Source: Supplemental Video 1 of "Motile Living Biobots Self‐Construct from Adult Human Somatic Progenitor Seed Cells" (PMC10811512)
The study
The authors grow multicellular spheroids, which they call Anthrobots, from normal human bronchial epithelial cells of adult donors, without genetic modification. Single cells grow in Matrigel for 14 days; the spheroids are then released from the gel and kept in low-adhesive dishes in liquid differentiation medium with retinoic acid. The authors study the spheroids' form and behaviour.

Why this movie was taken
It is a close-up of one spheroid, taken to look at its surface in fine detail and at high time resolution. It is a single grey-scale panel with no fluorescent marker evident; it looks like phase contrast, which the paper uses for similar images, but the movie's caption does not name the optics. It was collected by high-speed microscopy for 3 s and is shown at real time (80 frames in the file). No clock or scale bar is visible in the frames seen, and the spheroid's age and any treatment are not stated.

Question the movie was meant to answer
What, if anything, moves in or on the spheroid over a few seconds, where, and in what manner?

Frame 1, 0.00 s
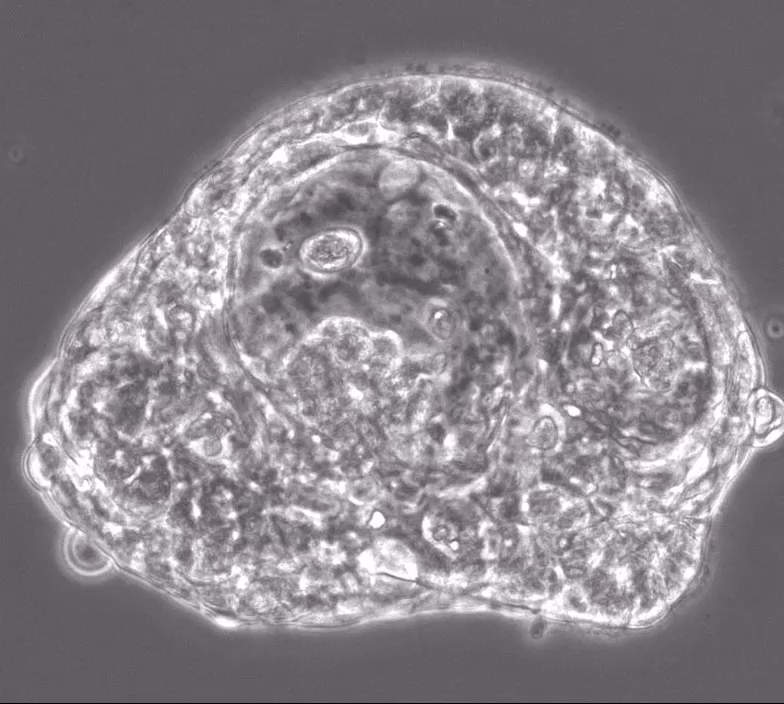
This spheroid is a small piece of airway epithelium, built by adult human bronchial cells. In such cultures, basal progenitors typically divide and give rise to secretory cells, which make mucus, and multiciliated cells. Each multiciliated cell carries many apical cilia, whose dynein motors bend the microtubule core using ATP, usually several to over ten times per second. In Matrigel, airway spheroids generally point their apical faces toward an inner lumen. After release into low-adhesion medium with retinoic acid, which supports ciliated differentiation, the apical faces can come to lie outward, where beating cilia push on the medium and can propel the whole body. A few seconds of fast imaging can therefore test whether cilia beat, on which surface, and whether neighbours coordinate.

Here the cells form a compact, lobed body with a continuous, mostly smooth outer boundary, so the epithelium appears cohesive. A large rounded compartment, probably a lumen, holds a separate rounded body, likely a shed cell, beside a granular mass that may be cells or debris. A few rounded cells or blebs cling to the outer margin. Faint fuzz and specks along the upper rim and lower-right lobe could be cilia with trapped mucus or debris, but one still frame cannot show whether they beat.

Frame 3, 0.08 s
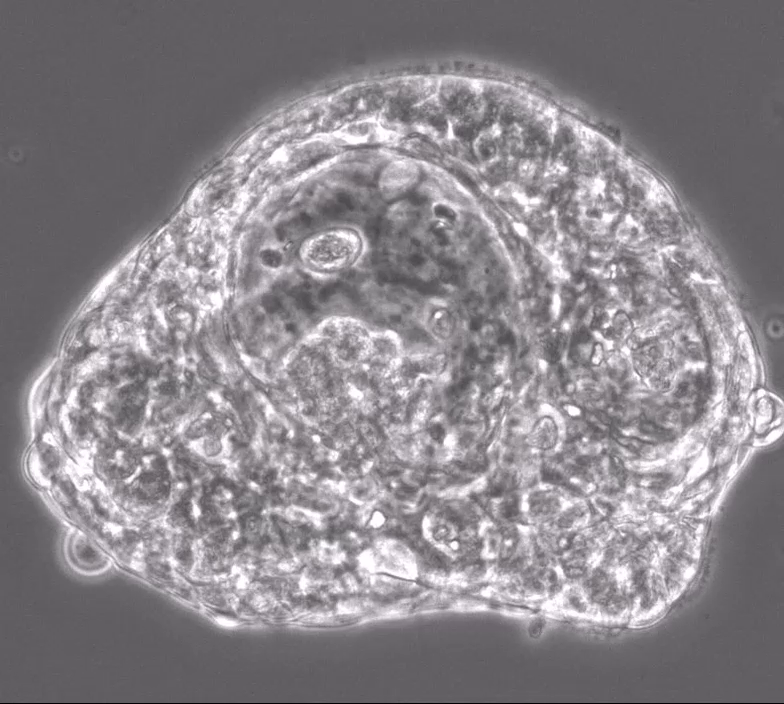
Cilia on the outward-facing surface are probably beating. Within 80 ms the fringe of fine projections along the upper rim changes its pattern, and farther down that slope scattered specks give way to a darker clump just outside the cell boundary. The fringe on the lower-right lobe also changes, and a small knob hanging beside it shifts slightly, perhaps pushed by local flow. The epithelial outline, the luminal body and the granular mass hold still, so this is not the whole spheroid shifting or refocusing. It also favours cilia over inert fuzz, although mucus or debris carried by them could make up some of the specks.

Dynein-driven bending is fast enough to reposition a cilium between frames; cell crawling or shape change is far too slow. With beats this quick and samples about 40 ms apart, stroke direction and coordination between neighbours cannot yet be read. The body's stillness does not rule out propulsion, because so little time has passed.

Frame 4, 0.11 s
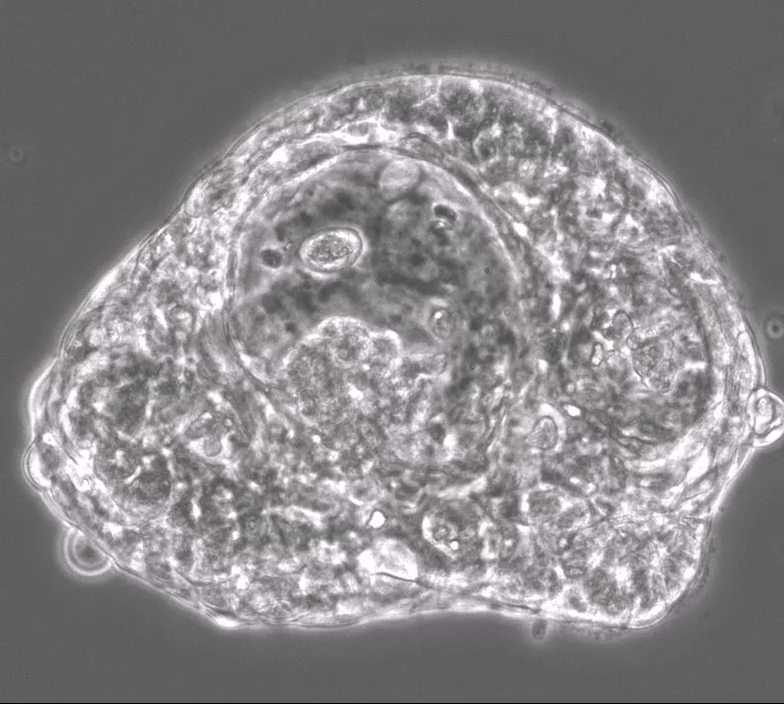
The outer cilia appear to keep beating, and one patch now looks more like a tethered tuft than loose cargo. On the upper-right slope, the dark clump just outside the epithelium has moved a short way back toward the crown and become more compact, still hugging the same stretch of surface. Dozens of cilia bending together on one multiciliated cell, perhaps with mucus stuck to their tips, could produce this. A free particle could also be carried that way by flow, so the identification is tentative.

The crown fringe has also rearranged, its dark specks fainter and differently placed, and the fringe under the lower-right lobe has a new pattern. The knob beside that lobe shifts only slightly. In airway cilia beating at about 10 Hz, 40 ms is nearly half a cycle, so this step cannot separate power stroke from recovery stroke. The cell layer and luminal contents stay put, keeping the visible motion at the outer face.

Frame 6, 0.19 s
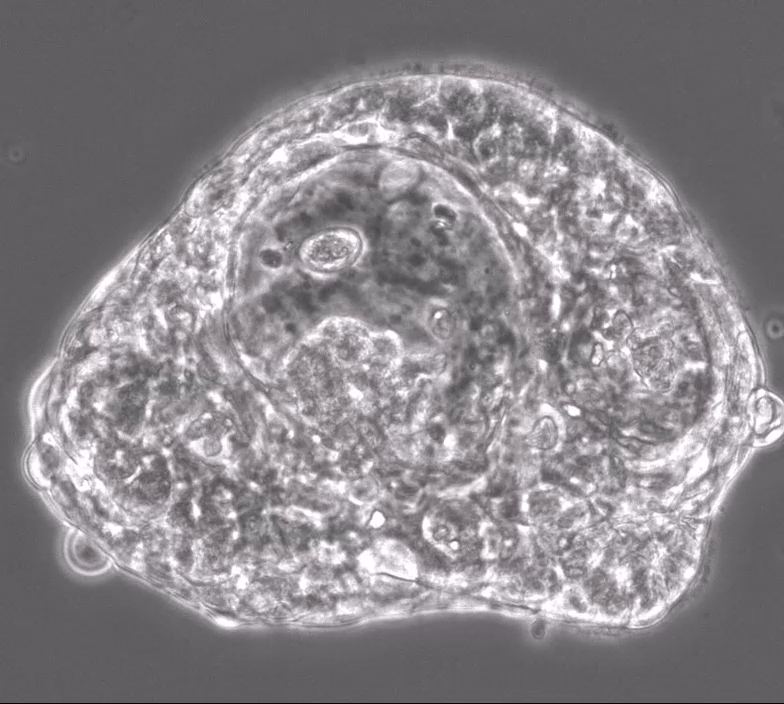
The tuft on the upper-right slope now behaves more like cilia rooted in a cell than cargo carried past it. Over 80 ms the compact clump shifts slightly away from the crown, the reverse of its previous step, and loosens into a more ragged patch over the same stretch of epithelium. Back-and-forth motion about a fixed base fits a multiciliated cell whose cilia bundle together and then fan apart as they bend. Mucus stuck to anchored cilia would move similarly, so it could still add to the dark material.

Crown cilia also seem to keep cycling, as distinct dark specks reappear there after fading, while the fringe around the lower-right lobe changes again. The knob beside that lobe barely moves and stays attached. With the epithelium and luminal contents still in place, the beating has produced no visible displacement of the body so far. Whether neighbouring patches share a rhythm remains unresolved at this sampling.

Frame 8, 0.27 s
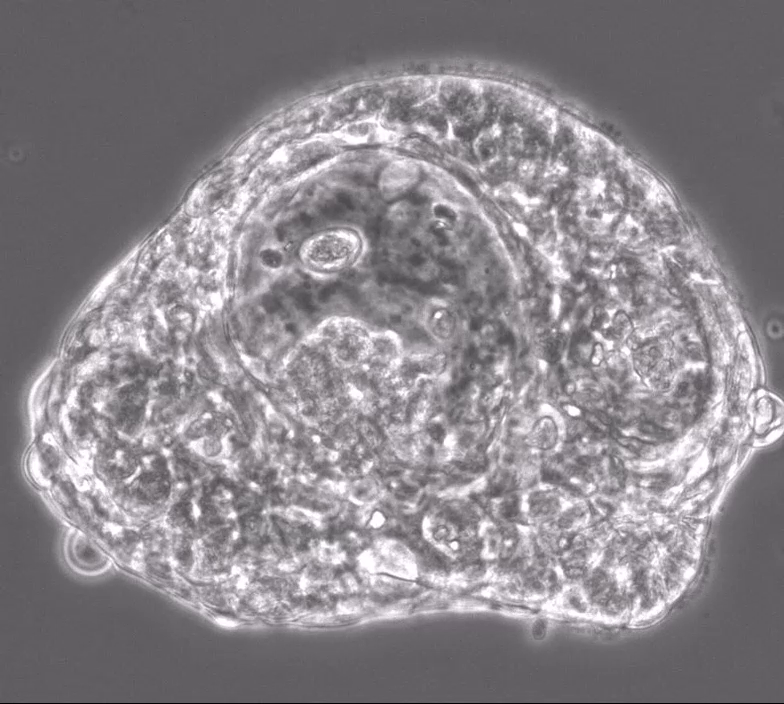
The outer cilia are probably repeating their strokes in place, which strengthens the case for tethered, active tufts. The tuft on the upper-right slope gathers into a dark, compact clump midway through this 80 ms, then opens again into separate specks over the same stretch of epithelium. It has now alternated between compact and loose more than once without drifting away, as expected if dynein bends cilia anchored in an apical surface. Free cargo in a steady current should have been carried off, though mucus stuck to the tips could still darken the clump.

The fringe beneath the lower-right lobe also changes between samples, and the attached knob shifts very slightly and returns, perhaps rocked by nearby cilia or flow. The crown's specks rearrange too. This alternation cannot give a beat frequency, because undersampled faster strokes could look the same. The cell layer and luminal contents remain still, so no propulsion is visible yet.

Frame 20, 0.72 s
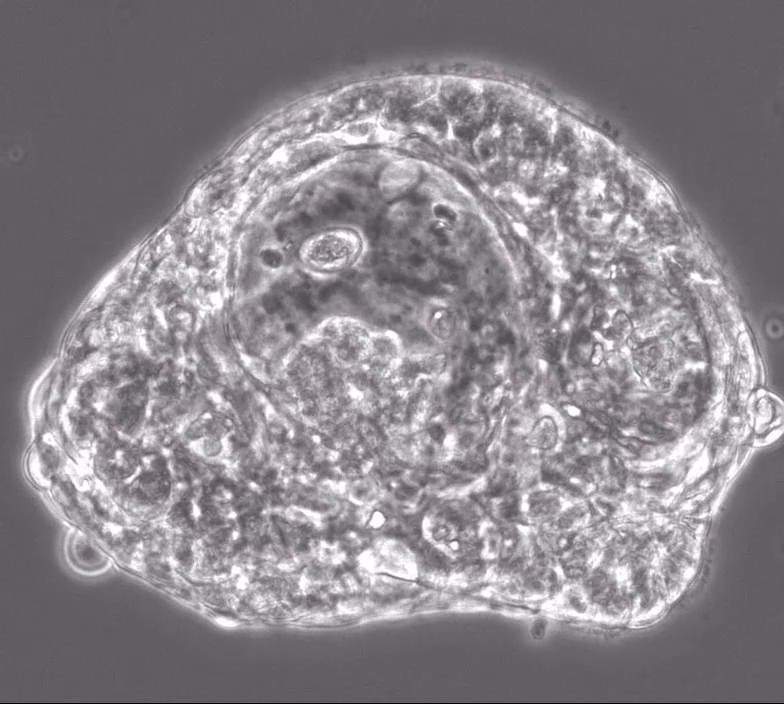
The outer surface is in a sustained, steady state of probable beating, confined to the same patches. The fringes at the crown and around the lower-right lobe keep changing, and the upper-right tuft passes through about three gather-and-loosen cycles in this 0.45 s, roughly seven per second, on its original stretch of epithelium. That pace is close to the 7.7 ± 1.2 Hz reported for cilia on other apical-out human airway spheroids (PMC12467051), further evidence for anchored cilia. A weaker active stretch also flickers on the right flank, between the tuft and the attached rounded cell.

The left half of the body, including its whole lower-left margin, shows no clear rhythmic motion at a sharply defined outline. Ciliation therefore looks lopsided in this plane, perhaps because multiciliated cells are clustered among other cell types. The knob on the lower-right lobe rocks but stays put, as expected for an attached cell fragment or mucus-bound debris pushed by nearby cilia.

The spheroid has not visibly moved. Uneven ciliation could produce net thrust or torque, but patches may cancel, or contact with the dish may hold the body. Small particles nearby also stay put, so they reveal no flow yet, though some may be stuck to the dish or optics.

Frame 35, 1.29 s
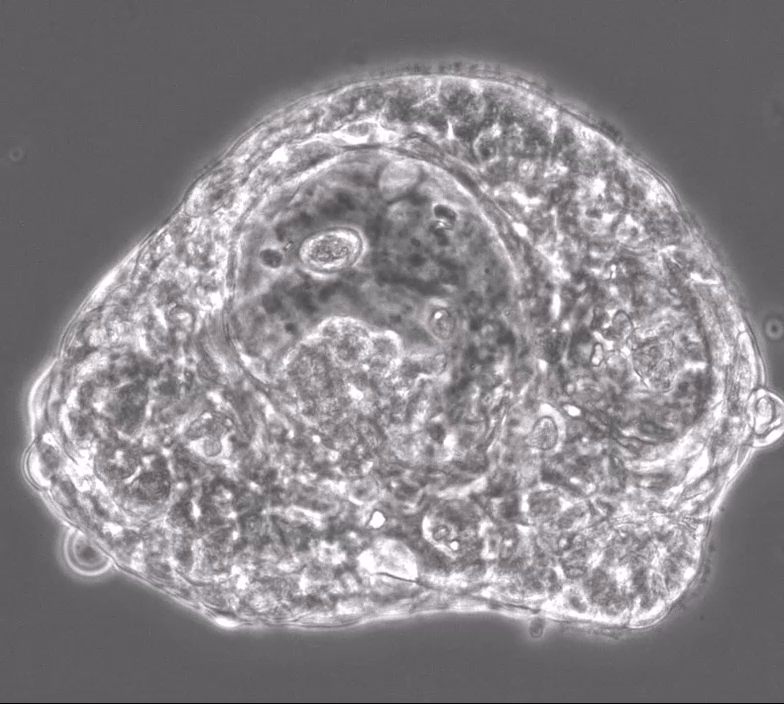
The outer cilia are probably still beating at a steady state, with no visible sign of slowing or stopping. The upper-right tuft still alternates between a compact clump close to the cell surface and looser specks, on the same stretch of epithelium, as expected if dynein keeps bending anchored cilia. Each cycle takes about 0.14 s, the same pace as before. Folding of much faster strokes could mimic it, but only strokes above about 13 Hz, so a true rate near 7 Hz is the simpler reading. The crown and lower-right fringes also keep rearranging.

The medium gives a first hint of flow: a small unattached speck just beyond the lower-right lobe has crept slightly toward it, while the epithelium stays fixed. One small shift does not establish a current.

The lumen offers a contrast: its rounded body and granular mass remain in place after more than a second, with no rhythmic motion. This fits active cilia facing mainly outward, but beating inside is not excluded, because it could lie out of focus, or thick mucus or attachment could hold the contents still.

The knob remains attached and the spheroid has not visibly moved. Thrust may therefore be weak, balanced between patches, or resisted by contact with the dish.

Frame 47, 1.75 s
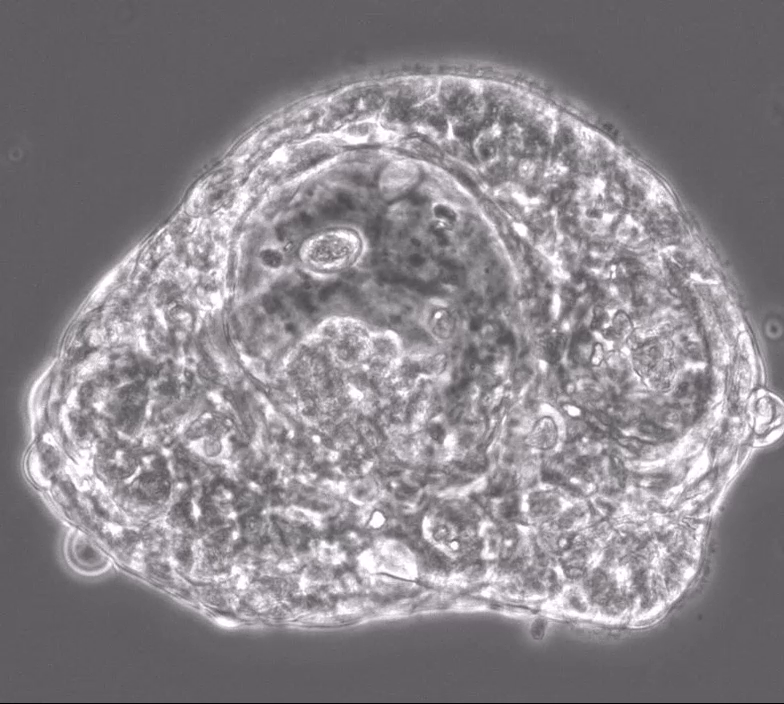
The outer cilia are probably still beating at a steady state: the active patches are the same as half a second ago, and none has visibly spread, stopped or drifted away. On the upper-right slope the tuft again stands as dark specks just off its usual stretch of epithelium. Its dark material tends to shift away from the crown over two or three samples and then to jump back within about one, repeating roughly seven times per second. The uneven cycle would suit a ciliary stroke with a fast and a slow phase, but about four samples per beat cannot say which is the power stroke.

Neighbouring patches keep different paces. The nearer slope cycles about six times per second and the crown nearly seven, so the multiciliated cells probably do not share one beat across the body, although each patch holds its own rhythm.

The lower-right knob rocks about five times per second but remains attached. The loose speck beyond that lobe has crept only slightly closer. The cell layer, luminal body and granular mass hold their places. After 1.75 s without visible translation or rotation, the cilia are probably stirring medium locally rather than propelling the body here, because patches cancel or the dish holds it.

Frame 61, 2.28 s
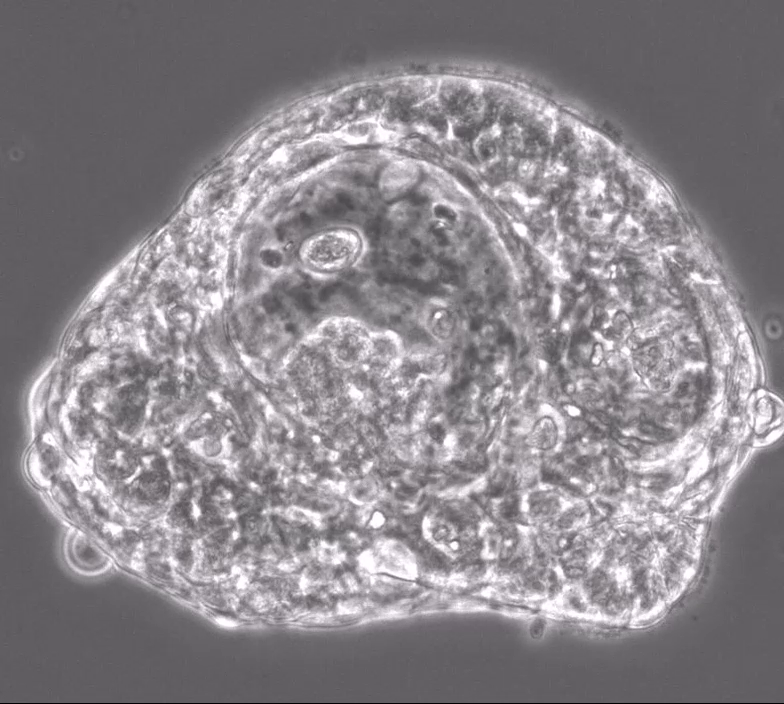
The outer cilia are probably still beating at a steady state, with the same patches active. Projections on the crown and the outer side and underside of the lower-right lobe keep rearranging, while the upper-right tuft remains on its stretch of epithelium and keeps its pace near seven cycles per second. This persistence fits multiciliated cells with a continuing ATP supply, though ATP is not measured here.

The medium now shows probable flow. The small dark speck just beyond the lower-right lobe, apparently unattached, moves closer to the lobe than it did in either of the previous half-seconds, and it sharpens as if also entering the focal plane. The epithelium and the other small particles near the body hardly move, so drift of the whole field does not explain it. Its steady one-way course exceeds its sample-to-sample jitter, which makes Brownian motion a poor explanation. Fluid drawn along by the lobe's cilia is the likelier cause, though one particle cannot map a current.

The neighbouring knob still only rocks, as expected of a tethered object. The luminal contents hold their places and the body shows no clear translation or rotation, leaving local stirring the likelier outcome here.

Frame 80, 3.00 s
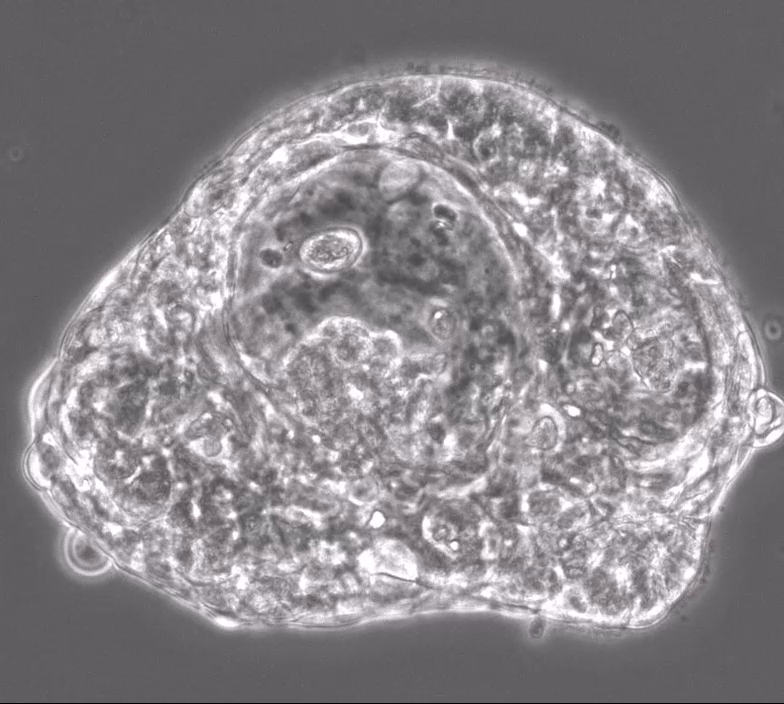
The outer cilia are probably still beating as the movie ends, on the same patches and at the same pace. The fringe around the outer side and underside of the lower-right lobe rearranges from one 40 ms sample to the next, and the crown and upper-right tuft still carry their projections.

The case for local flow is now stronger: the loose speck beyond that lobe speeds up, covering about twice as much ground per second as in the previous interval, and ends just outside the fringe, still separate from it. Faster movement nearer the surface is what cilia-driven flow would give, because fluid moves most beside the strokes and slows with distance; random jitter would not keep one direction. It remains one particle, and it could also have shifted in depth.

The attached knob keeps rocking in place, and the epithelium and luminal contents stay where they were. Over 3 s, visible motion is therefore concentrated in patches on the outward surface, where dynein-driven bending probably stirs nearby medium without visibly moving the body. The patches keep different rhythms of roughly five to seven per second, so no beat common to the whole body is evident. Stroke direction remains unresolved, and this short record cannot show whether the spheroid swims under other conditions.

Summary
This spheroid is a cohesive airway epithelium that carries probable motile cilia in patches on one side of its outer face. In multiciliated cells generally, dynein bends cilia using ATP, and their strokes push the surrounding fluid. Between 0.00 and 0.27 s, the projections at the crown and around the lower-right lobe rearrange from sample to sample. The upper-right tuft gathers and loosens over one stretch of epithelium, as anchored cilia would.

This activity continues through 0.72, 1.75 and 3.00 s without visibly slowing. The patches cycle roughly five to seven times per second, each at its own steady pace, close to the 7.7 ± 1.2 Hz reported for other apical-out human airway spheroids (PMC12467051). The knob under the lower-right lobe is rocked about five times per second, probably by nearby cilia or flow, while the neighbouring epithelium stays fixed. A loose speck creeps toward this lobe from about 0.8 s and speeds up as it nears, by about 3% of the body's width in all, which points to local flow. The luminal contents stay in place and the body shows no translation or rotation, so the cilia probably stir medium locally here.

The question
The movie answers most of it. Fine surface projections, probably cilia, move rhythmically in place on the crown, the upper-right slope, a weaker stretch of the right flank and the lower-right lobe. The left half of the outline shows almost none, apart from a faint hint on the upper-left shoulder. Comparing 0.00, 0.11, 0.72, 1.75 and 3.00 s shows the changing fringes against a fixed cell layer. The kymograph confirms repeated, confined motion at the knob.

The manner is partly resolved. Speed, anchoring and rhythm favour dynein-driven beating, but no marker identifies the cilia, and mucus may add to the clumps. The different paces argue against one beat shared across the body. With about 38 ms between samples, only strokes faster than about 13 Hz could masquerade as these rhythms, but stroke direction remains unresolved. The body does not visibly swim, whereas a straight-swimming Anthrobot in another movie of the study covers about a tenth of its diameter in 3 s.

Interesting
1. Each patch keeps its own rhythm: about 7 per second at the tuft, 6 on the nearer slope, 5.6 to 6.9 at the crown, and 5 at the knob. Separate multiciliated cells may set their own pace. The knob matches one stretch of fringe beside it (near 5), so it may act as a passive reporter of ciliary force. Confidence is high for the different rhythms and moderate that they are true beat rates. Imaging at several hundred frames per second, with and without a dynein inhibitor, would test this.

2. Ciliation looks lopsided, with activity on the crown, right side and lower-right lobe and almost none on the left. Such a pattern could bias thrust or torque, yet the body stays still, perhaps held by the dish. Confidence is high in this plane and low for the whole body. Acetylated-tubulin staining in three dimensions, combined with bead tracking and release from any dish contact, would link pattern to movement.

3. The probable lumen keeps its rounded body and granular mass still, with no rhythmic motion. Apical ciliation may face mainly outward, or mucus may immobilise the contents despite inner cilia. Confidence is high for the stillness and low for its cause. Staining cilia and apical markers, and injecting luminal beads with or without mucolytic treatment, would distinguish these.

